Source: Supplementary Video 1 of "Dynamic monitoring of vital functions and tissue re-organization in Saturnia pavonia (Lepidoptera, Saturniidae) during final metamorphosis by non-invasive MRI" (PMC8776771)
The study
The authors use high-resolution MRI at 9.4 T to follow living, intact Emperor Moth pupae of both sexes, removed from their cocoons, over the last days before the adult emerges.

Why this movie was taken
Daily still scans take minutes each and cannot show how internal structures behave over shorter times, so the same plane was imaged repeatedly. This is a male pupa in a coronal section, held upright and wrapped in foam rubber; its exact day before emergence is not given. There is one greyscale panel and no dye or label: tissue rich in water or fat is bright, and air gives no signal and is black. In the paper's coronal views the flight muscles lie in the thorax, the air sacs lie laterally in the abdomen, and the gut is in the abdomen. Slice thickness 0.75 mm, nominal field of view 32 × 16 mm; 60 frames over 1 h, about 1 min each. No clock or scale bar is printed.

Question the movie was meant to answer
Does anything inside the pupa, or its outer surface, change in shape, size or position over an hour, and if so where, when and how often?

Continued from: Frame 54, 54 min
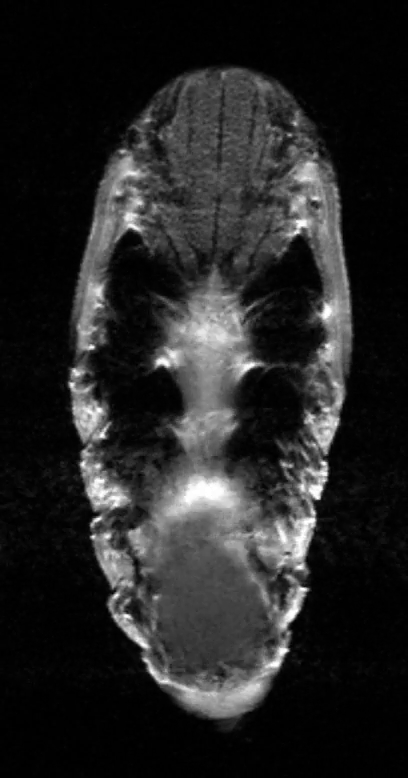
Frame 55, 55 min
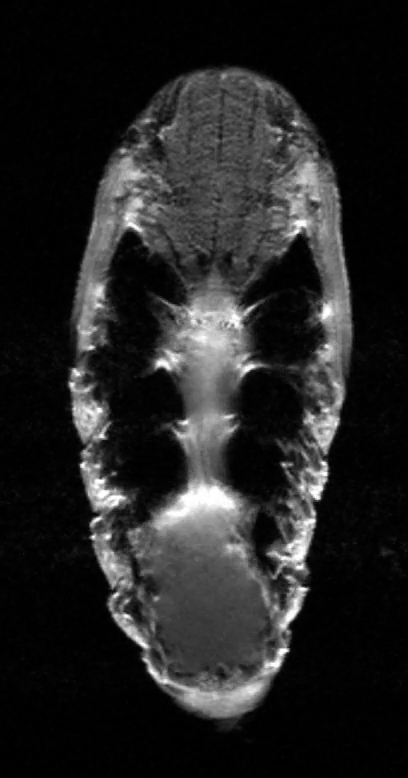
The moth completes its fifth reset in the abdomen, but the front of the thorax does not return to its earlier state. Both hind air sacs are clear and fully gas-filled, and the column between them slims to a waist with sharp paired projections. The cap tightens into a bright, tilted band. This supports the reading that the haze at 54 min came from averaging the release within one scan. Flight-muscle clefts have faded, so haemolymph has probably returned forward.

Yet the bright tissue beside the front of the flight muscle comes back only in its rear part. Further forward on that side a dark space remains, about twice its former resting size, and the front tip has not regained its signal. After four earlier bouts this region recovered completely, so some fluid there has probably been replaced by gas or drained out of the slice.

The soft lobe has largely left the gas pocket, which is about nine tenths reopened.

A broad, brighter zone already grades from the cap into the hind sac's darker contents. Because it appears within a minute of release, slow settling, which I suggested at 51 min, cannot be its only cause; contents withdrawing from the slice, or fluid mixing at the sac's front, are alternatives.

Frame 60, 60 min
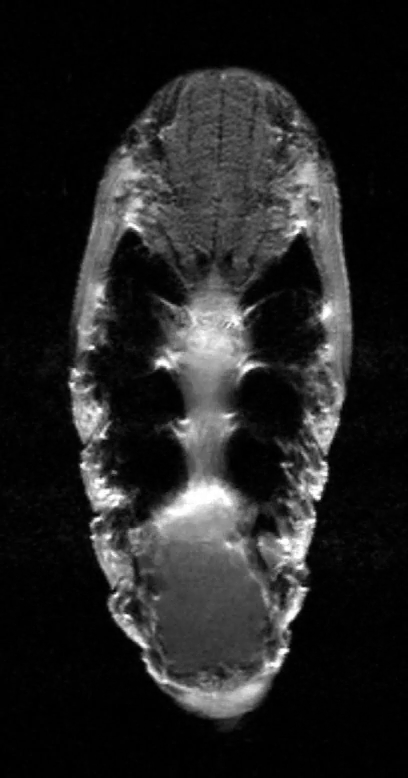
The moth rests for about three minutes after its fifth reset, then probably begins another shift as the recording ends. The gas pocket stays open through 57 min, narrows slightly at 58 min, and by 59-60 min a rounded lobe of soft tissue fills its rear part, much as at 40 and 52 min. Tissue around the front of the thorax dims slightly in the same scans, but the cap swells only slightly, the hind air sacs stay full and the flight-muscle clefts barely change, so this could become a sixth bout or stop early as at 22 min. It comes about nine minutes after the last onset. The dark space beside the front of the flight muscle and the dim tip persist, so that change has lasted since 51 min.

Meanwhile, the bright zone under the cap brightens, and by 57-60 min it meets the darker contents at a nearly straight border. A similar border stood at the same place late in earlier rests, such as 49 min, after being disrupted by each bout. In an animal held upright, this repeated re-forming suggests lighter fluid gathering above denser meconium at rest. That revives settling, which I played down at 55 min; bouts may remix the layers, so some apparent sac lengthening could be stirring of the contents. The border's tilt, from almost level to about 15 degrees, is too uncertain to prove that it follows gravity, and a fold crossing the slice remains possible.

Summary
This nearly complete male moth keeps its body outline almost fixed while haemolymph, soft tissue and gas trade places inside it. At rest, the hind air sacs are full, the gut column is slim, and the flight-muscle clefts are narrow. In a bout, soft tissue fills the gas pocket beside the hind sac, the bright cap rises about 1 mm toward the head, and the hind air sacs lose about 70% of their area in this slice on one side and 45% on the other. Flight-muscle clefts open and a bright layer thickens behind the hind sac, so haemolymph probably moves backward. The sac's dark contents taper forward by over 1 mm and its floor lifts by about 0.5 mm. Most of this resets within about a minute, while the gas pocket and the sac's front finish over the next minutes.

Five full bouts began near 4, 13, 27, 39 and 50 min and reset by about 8, 17, 32, 44 and 55 min. The contents advanced equally far in all five, though with a less crisp front in the last two. A brief, incomplete shift came at 22-24 min, and another shift was starting at 58-60 min. The fifth bout also left a lasting change: from 50-51 min, signal is lost beside the front of the flight muscle on one side and at the front tip, and it only partly returns. The driver is unseen; heartbeat reversal and abdominal or gut-wall contraction all remain possible.

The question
The movie answers this clearly for internal structures in this plane, and partly for the outer surface. The hind air sacs, gas pocket, cap, hind-sac contents, gut column and flight-muscle clefts all change reversibly. Rest at 0 and 44 min contrasts with displacement at 14 and 31 min; 60 min shows tissue re-entering the pocket. Five full bouts and one incomplete shift occurred, starting 5-14 minutes apart and usually lasting four to five minutes when full. The front abdominal air sacs gain only a few percent in area. The one lasting change is at the front of the thorax after 50 min. The body's side outline does not measurably move. The front edge shifts forward by only about 0.02-0.06 mm during bouts, near the detection limit; after 51 min a small part of its visible edge recedes by about 0.08 mm, probably because fluid under the cuticle lost its signal there. Out-of-plane motion could be missed. One slice cannot give volumes, and one-minute scans hide heartbeats and blur fast resets.

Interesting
First, thorax and abdomen change together: flight-muscle clefts open as the hind air sacs shrink and the layer behind the hind sac thickens. Haemolymph transfer could ventilate the flight muscle before emergence. I am confident of the coupling, moderately of the transfer, and unsure of the function. Flow-sensitive MRI with heartbeat and CO2 recording could test it.

Second, a fluid-bright region at the front of the thorax turns dark at 50-51 min and stays so, after four bouts that left it unchanged. Gas may have entered an air sac or the space under the pupal cuticle as the moth prepares to emerge. I am confident of the change, since the rest of the thorax stayed in place, but the cause is a guess. Longer recording with adjacent slices would show whether it spreads.

Third, bouts start with a step of about a minute, creep further for one to three minutes, and release in a single step; the 22 min shift stopped early. This could reflect sustained contraction that suddenly relaxes, under a loosely timed nervous command. The time course is well supported, the mechanism speculative. Faster imaging with abdominal muscle or nerve recordings would separate it from heartbeat reversal.

Fourth, a bright zone re-forms above the hind sac's darker contents after every bout and gains a straight border late in rests. Lighter fluid may settle above denser meconium, and bouts may stir them. A female pupa filmed for the same study shows bright fluid above dark material with a sharp, level border in the hind abdomen, which supports layering. I am only moderately sure, because most of the zone returns within a minute or two and a fold could look similar. Rotating the pupa and imaging adjacent slices would test whether the border follows gravity.

